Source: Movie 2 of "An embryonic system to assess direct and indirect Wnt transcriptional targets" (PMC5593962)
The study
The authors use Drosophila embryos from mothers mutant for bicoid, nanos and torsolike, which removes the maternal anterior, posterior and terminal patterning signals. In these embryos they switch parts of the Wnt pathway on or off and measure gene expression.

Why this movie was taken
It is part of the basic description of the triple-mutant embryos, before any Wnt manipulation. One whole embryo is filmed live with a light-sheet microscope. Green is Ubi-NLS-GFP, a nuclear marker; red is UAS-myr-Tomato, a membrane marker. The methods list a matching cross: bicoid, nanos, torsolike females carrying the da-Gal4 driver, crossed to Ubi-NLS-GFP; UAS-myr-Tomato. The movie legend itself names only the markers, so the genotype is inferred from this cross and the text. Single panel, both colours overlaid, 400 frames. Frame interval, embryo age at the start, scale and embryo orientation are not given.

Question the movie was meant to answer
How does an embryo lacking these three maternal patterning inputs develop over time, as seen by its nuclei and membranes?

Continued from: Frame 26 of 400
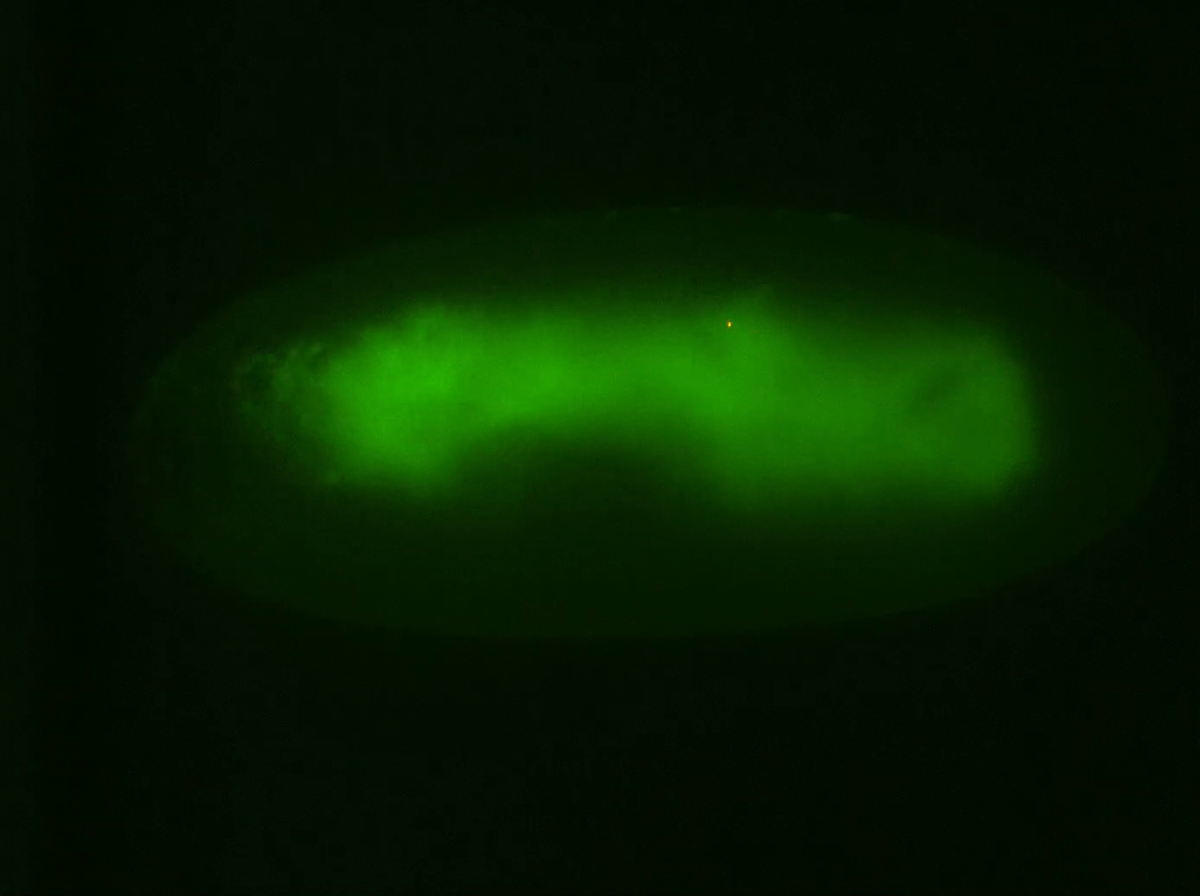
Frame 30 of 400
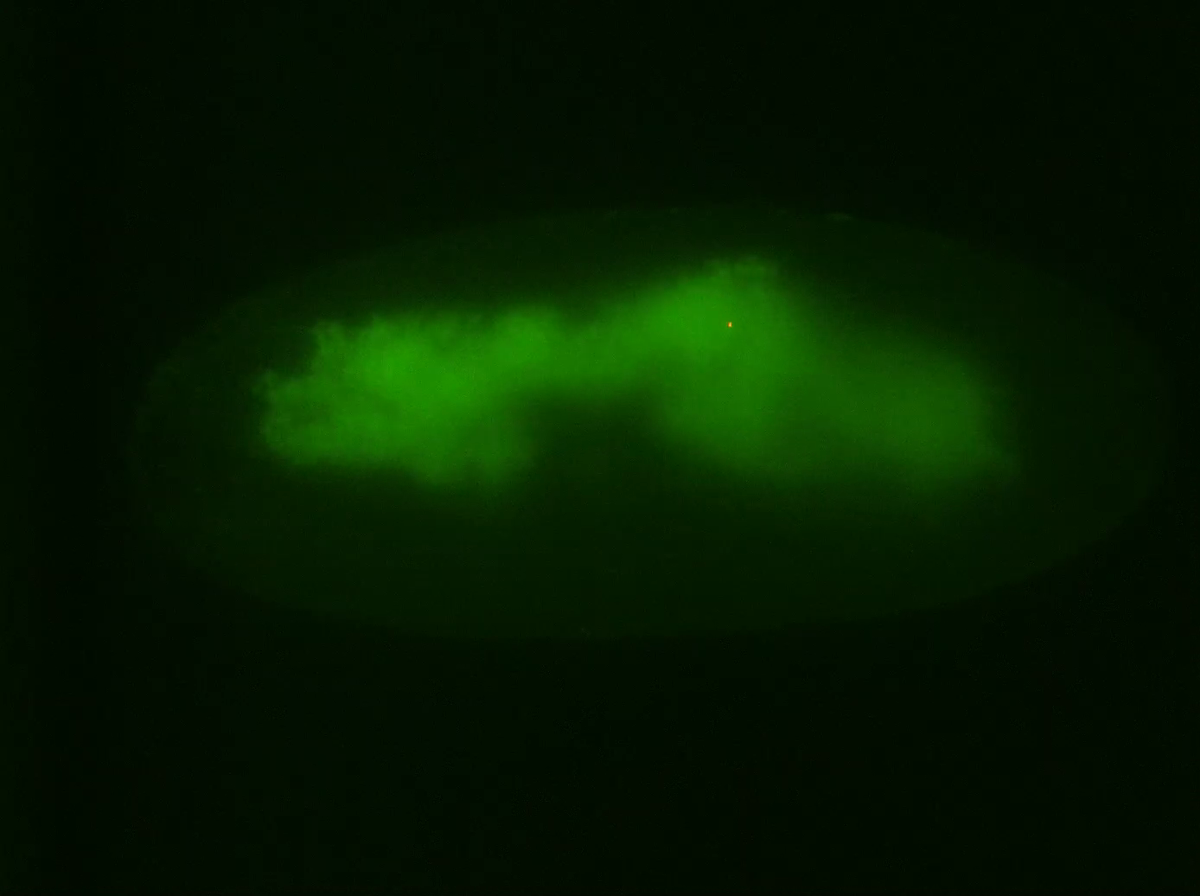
The embryo is now pushing yolk sideways at mid-egg while drawing it back from both poles, so the poleward extension has reversed again. Opposite the arch, a yolk shoulder moves steadily outward by nearly a tenth of egg width, led by a granular tuft, while the arch narrows and cuts slightly deeper. Cytoplasm entering from the arched flank may therefore be displacing yolk across the egg as well as along it, as uneven cortical contraction could do.

At the ragged end, scattered granules are replaced by a dense, lobed mass whose tip ends slightly farther from the pole. The blunt end retreats by a few percent of egg length, dims and loses its slit-like pocket, so some yolk there has probably left the imaged plane. The returning ragged edges confirm that the recent smoothness did not signal cellularisation. The recurring reversals still favour a pre-cellular embryo, but neither reporter resolves nuclei or membranes.

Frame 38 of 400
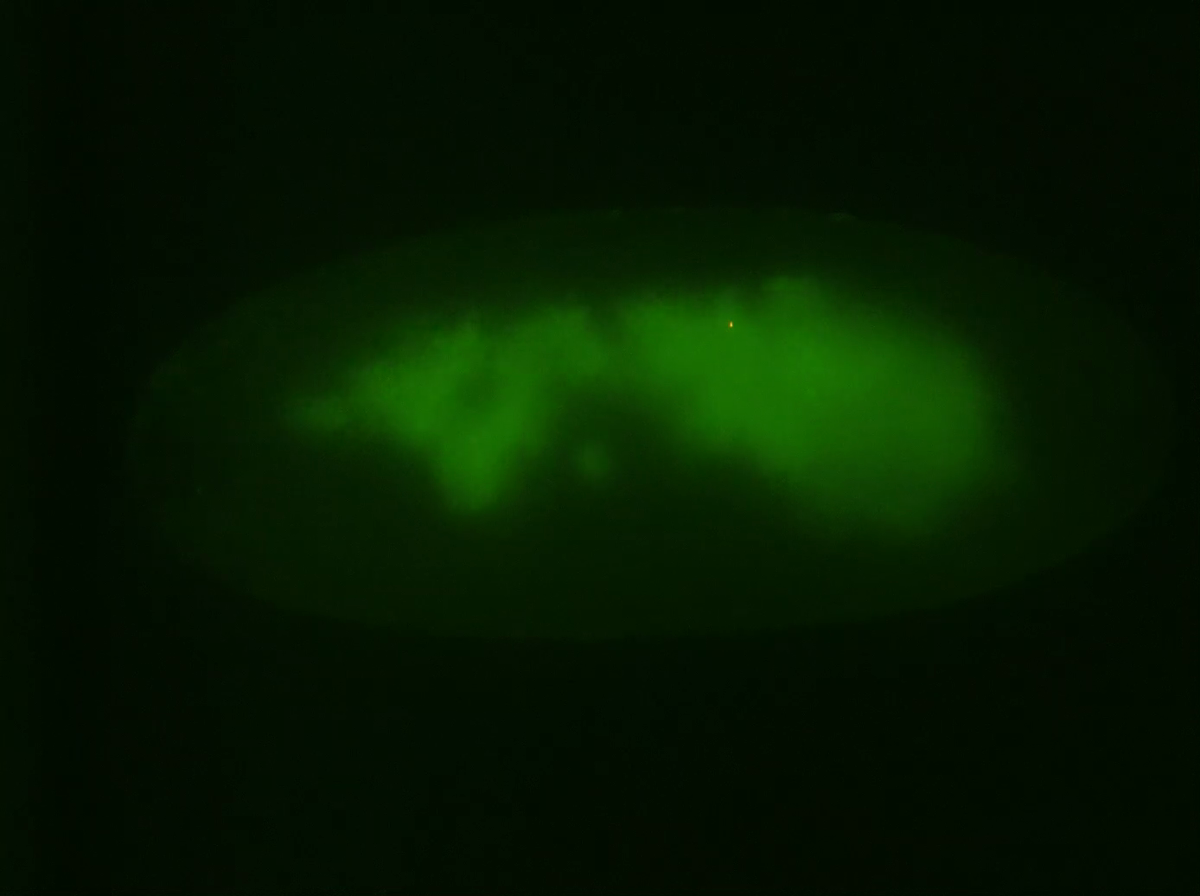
The embryo's contents have reversed their flow across the egg. The shoulder opposite the arch peaks, then retreats by about 7% of egg width, while yolk on either side of the arch pushes toward the arched flank: a blunt lobe lengthens in the ragged half, and the blunt half broadens and brightens. Meanwhile the ragged tip thins to a narrow tongue and the blunt end holds its position. Yolk is therefore probably being redistributed sideways within each half, with some coming in from other depths.

A notch forms opposite the arch, leaving a thinner bridge of yolk, and a dim pocket opens in the ragged half; cytoplasm is probably entering both. A small yolk clump also sharpens within the arch, almost in place and without visibly detaching from the main mass, so it probably rose into the imaged plane. Yolk inside the arch argues against a sealed tissue fold there and fits syncytial streaming. The stage remains inferred, because neither reporter resolves nuclei or membranes.

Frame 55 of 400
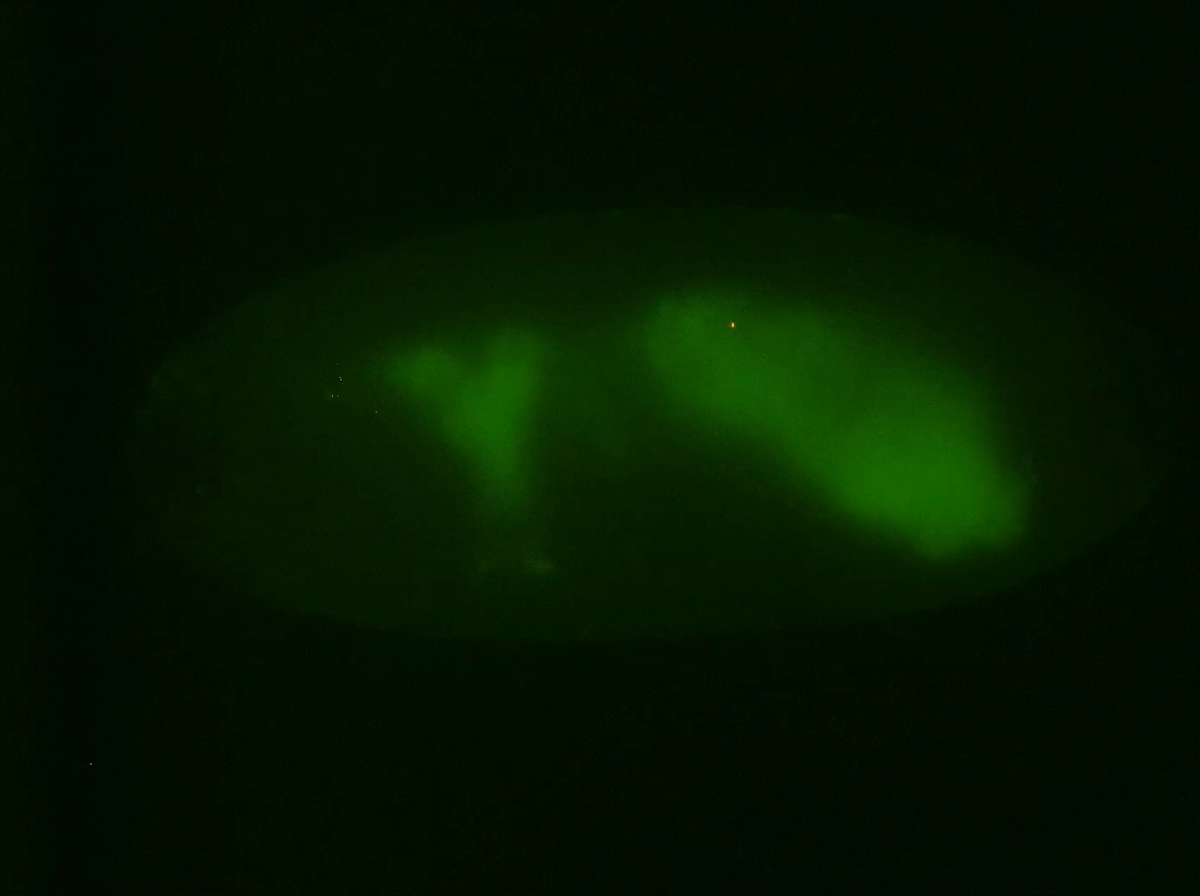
The embryo's yolk has separated at mid-egg into two masses in the imaged plane, as yolk-poor material widens from the arch. The thin bridge fades almost in place over the first several frames instead of snapping, and the small clump in the arch fades with it, so yolk has probably moved to another depth; the masses may still connect there.

The blunt-end mass meanwhile pushes obliquely toward its pole and the arched flank by about 5% of egg length, then slips back about 2% and narrows. This is its third push toward that pole, each followed by a retreat, with a longer gap than before. The ragged tongue withdraws by nearly a tenth of egg length, and its dim pocket opens into a notch, leaving a Y-shaped remnant. Yolk also appears faintly near the cortex beyond the remnant's stem at the end.

In wild-type syncytial embryos the nuclear array also moves poleward and partly back after each mitosis [PMC8641897], so repeated pushes still fit syncytial streaming. But the arch has outlasted several reversals, so I treated recurrent flow as too complete an explanation: lasting cytoplasmic accumulation or an unseen tissue fold remains possible. Neither reporter resolves nuclei or membranes.

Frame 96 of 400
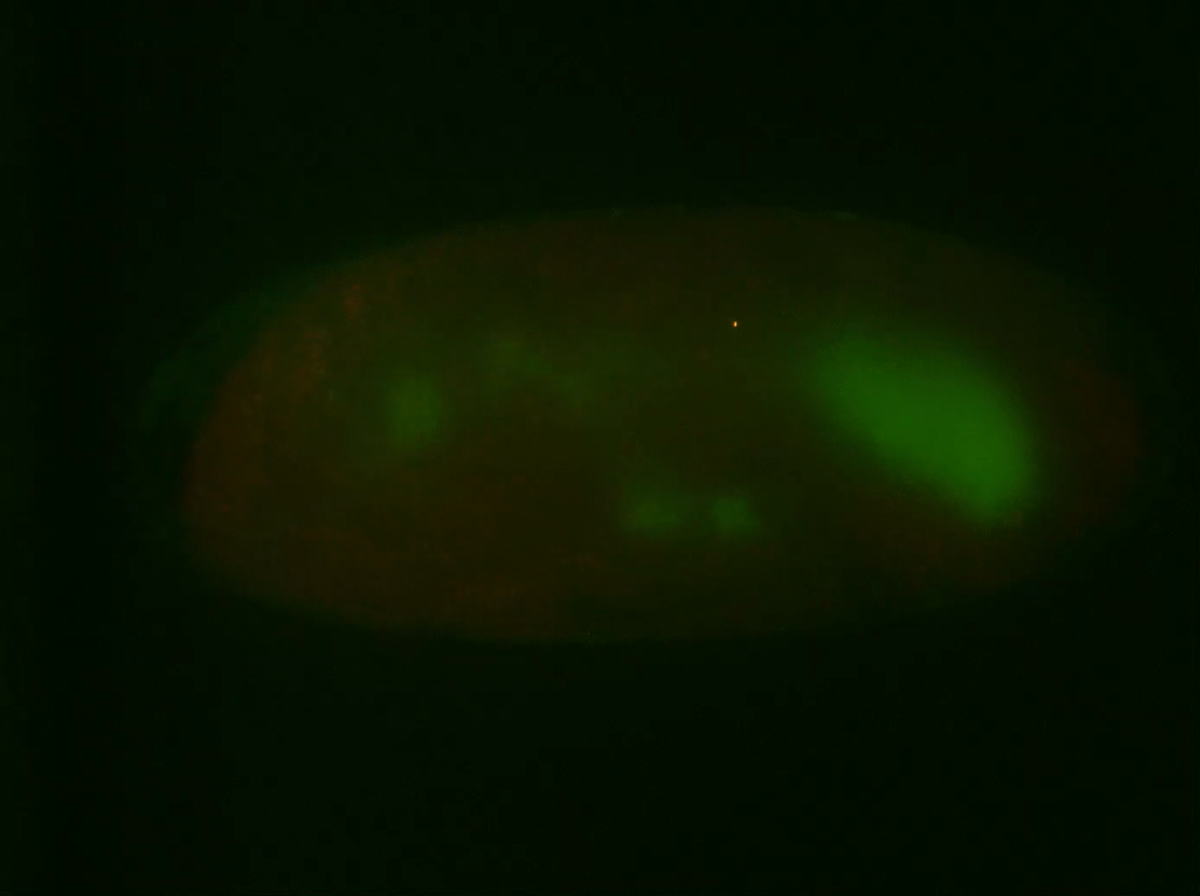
The embryo's body withdraws from its shell at both poles in turn. At the blunt pole its end first pulls back by 4–5% of egg length and straightens, leaving a clear crescent of fluid. A rounded knob then grows out of this flat front into the space, while the ragged end draws off its own shell. Late on both ends shift toward the blunt pole by about 3% of egg length, so the whole body may be sliding, with contraction earlier. A free end that holds its shape points to coherent tissue. I therefore leaned too heavily on pre-cellular streaming: the lasting arch could reflect a cellularised layer folding, though no cell outlines prove it.

Zygotic myr-Tomato becomes detectable early in the interval, first near the ragged pole, and rises faster toward the end, when the knob carries it too. Tomato must be transcribed, translated and matured before it glows, so its gene was probably already active during some of the earlier movements.

The yolk meanwhile breaks into separate clumps. The Y-shaped remnant first joins yolk near the cortex, then comes apart, while the blunt-end mass splits, its inner part fades and its outer part shrinks and later enlarges. Tissue pushing between yolk pockets could explain this, with yolk also changing depth. NLS-GFP still resolves no nuclei.

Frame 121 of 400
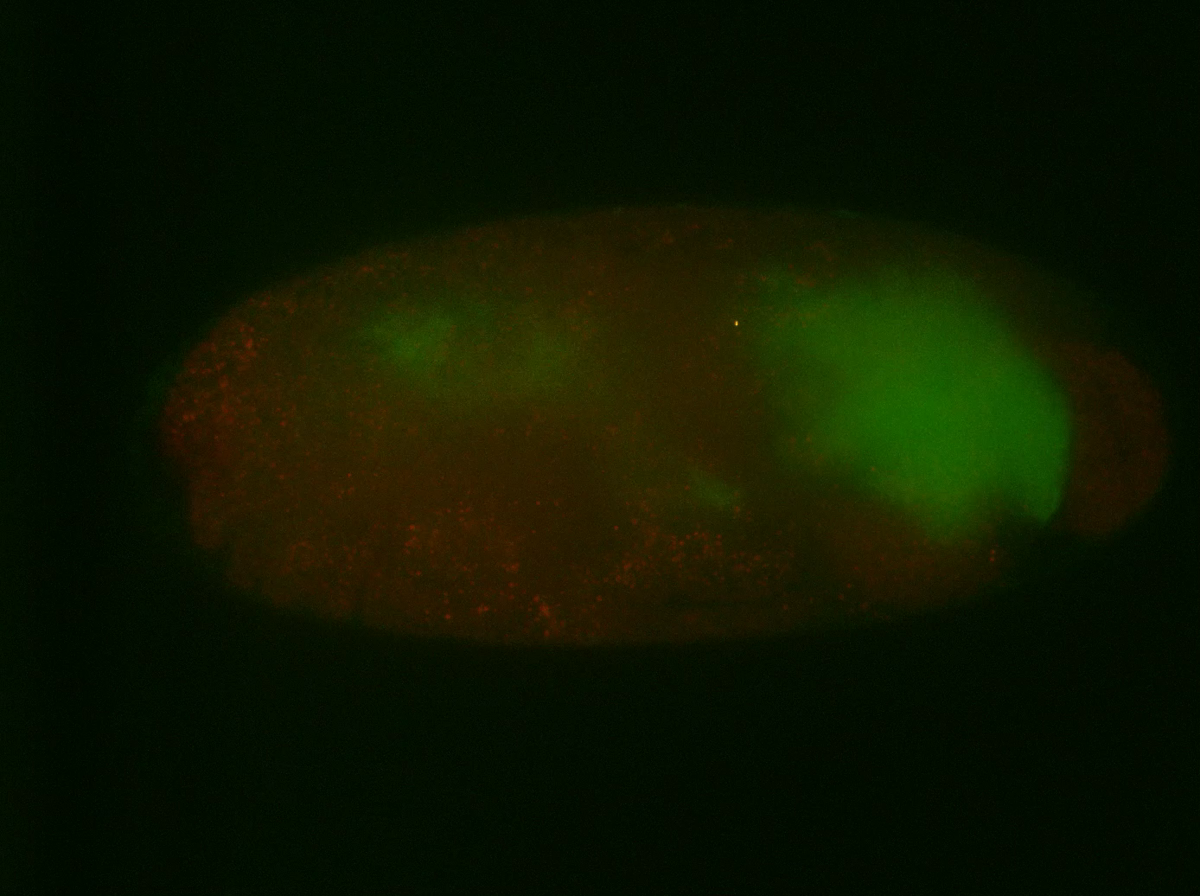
The embryo now looks like a tissue-covered body reshaping around its yolk. At the blunt pole, a rounded Tomato-bearing knob becomes distinct, separated from the flank by a deepening notch. The yolk mass enlarges and gains a sharp edge against the knob, as expected if a tissue fold bounds it. This favours a cellularised embryo over a streaming syncytium, although no cell outlines are resolved.

At the ragged pole, the body draws back slightly further at first, then pushes out again, mostly closing the gap to the shell and ending with a small indentation. The knob meanwhile creeps outward, so the body lengthens at both ends; whole-body sliding, which I had kept open, cannot explain this later phase.

The paired mid-egg yolk clumps fuse, then fade, while yolk reappears in the ragged half, probably through displacement between depths. Tomato strengthens into scattered puncta along one flank and at the ragged pole, perhaps membrane-rich vesicles or debris from dying cells. NLS-GFP still shows no distinct nuclei.

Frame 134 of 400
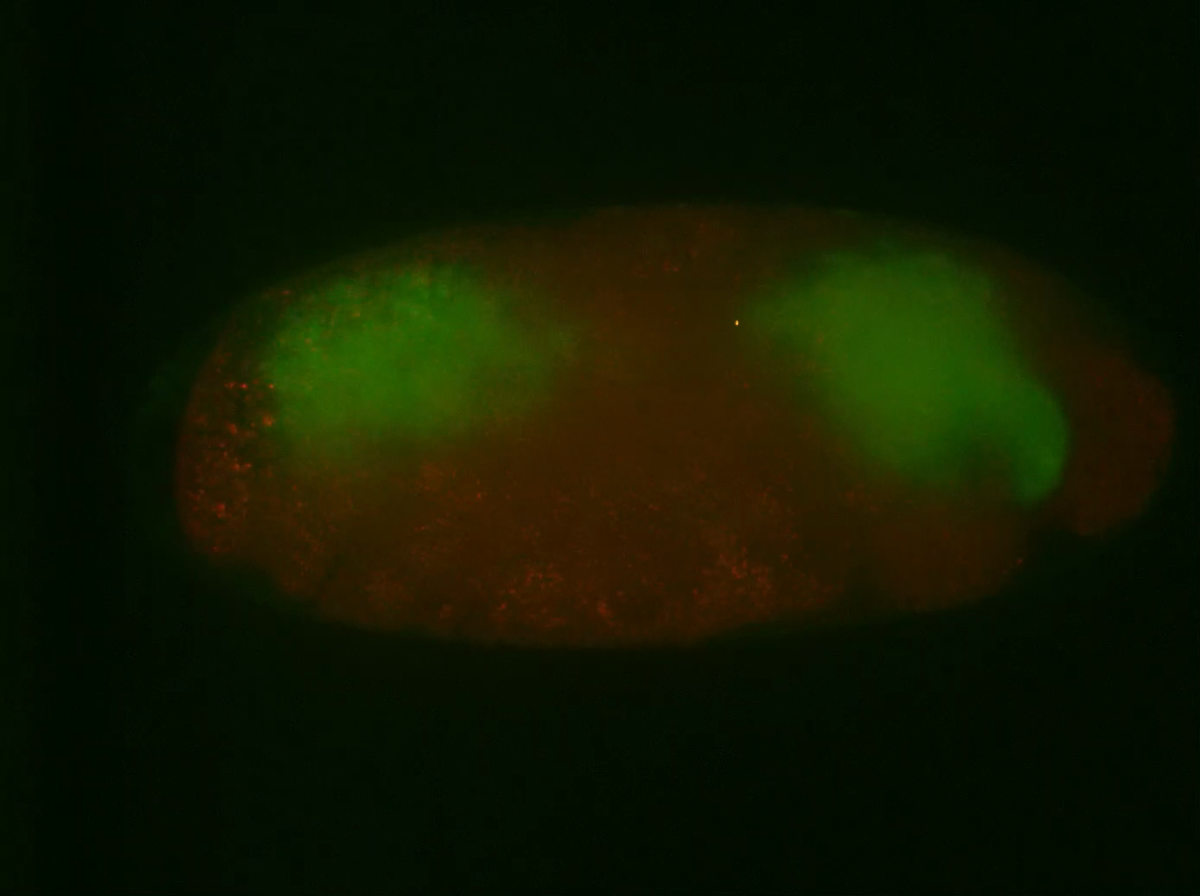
The embryo is shifting yolk into the ragged half while tissue presses into the yolk at the blunt end. The faint yolk patch in the ragged half brightens and enlarges, fastest in the second part of the interval. Its leading edge gains nearly a tenth of egg length toward the pole, while its mid-egg edge barely moves. The blunt-end mass loses yolk along one flank, where Tomato-bearing tissue indents it into a hook. Displacement through unseen depths could link these changes, although the ragged-half yolk may simply be rising into the plane.

A shallow furrow now sets off a lobe of that flank beside the knob's notch, strengthening the case for folding tissue. The ragged pole draws back about 2% of egg length while the knob moves out less, so slight sliding may add to local contraction.

Near the ragged pole, Tomato puncta become more numerous, fitting continued build-up of the reporter; their apparent coarseness is unreliable, because stored detail varies between frames. Rounded dark gaps scallop the yolk edge there and may be cells or vacuoles. NLS-GFP still resolves no nuclei.

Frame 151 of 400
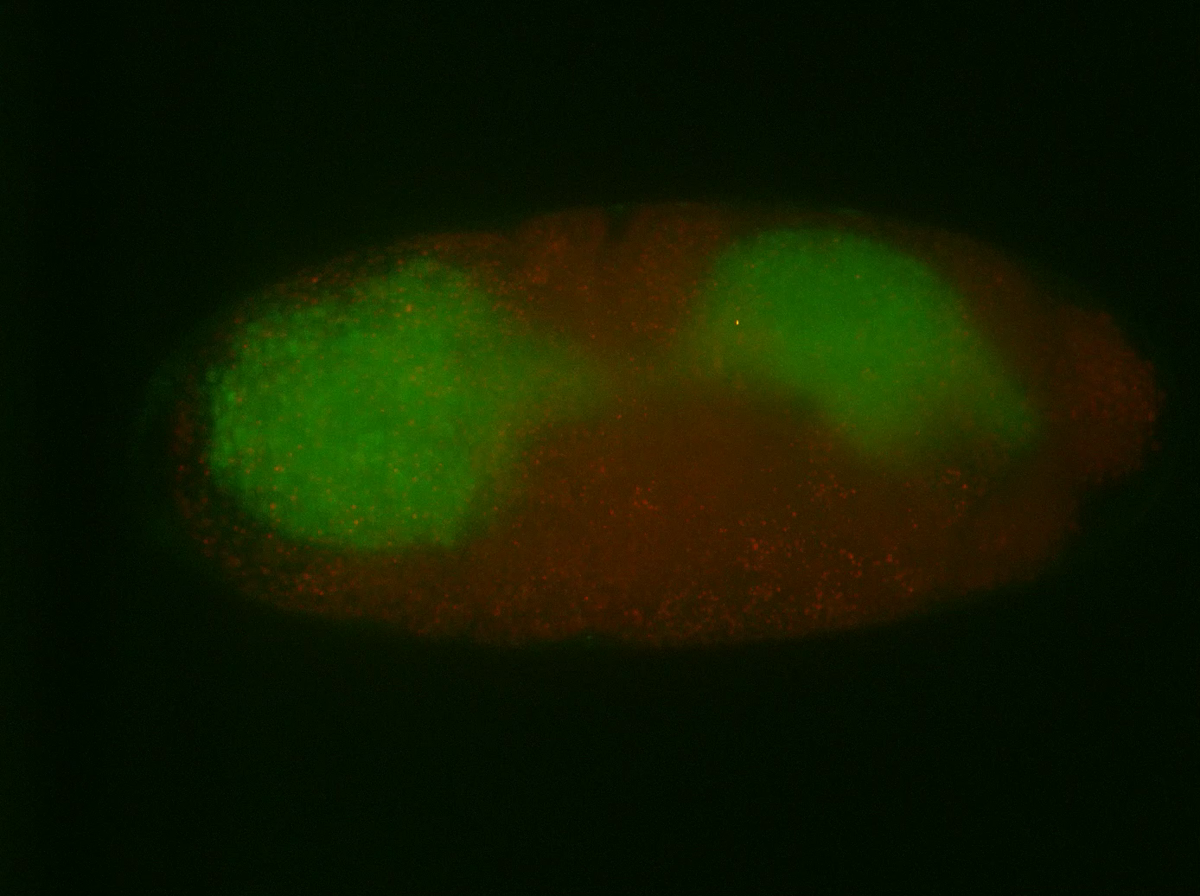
The embryo is collecting more visible yolk in its ragged half while the blunt-end yolk withdraws from the knob. The ragged-half mass first advances about 5% of egg length toward its pole, then almost stops there as it keeps widening across the egg. At the blunt end, the hook fades and the mass shifts toward mid-egg, where a faint tail from the other mass nearly meets it. The two are therefore probably one yolk body continuous at another depth, squeezed by the surrounding tissue, though some yolk is also rising into the plane.

Small furrows come and go along the Tomato-rich flank, and a sharp notch appears late at mid-egg on the opposite flank. Such shifting folds suggest a contracting or buckling epithelium rather than fixed segmental grooves. The knob narrows and draws in slightly near the end.

Tomato puncta over the ragged pole and its yolk show no clear change in number; they look finest in the last frame because its stored detail is sharper. They may lie in cells covering the yolk. NLS-GFP still resolves no nuclei.

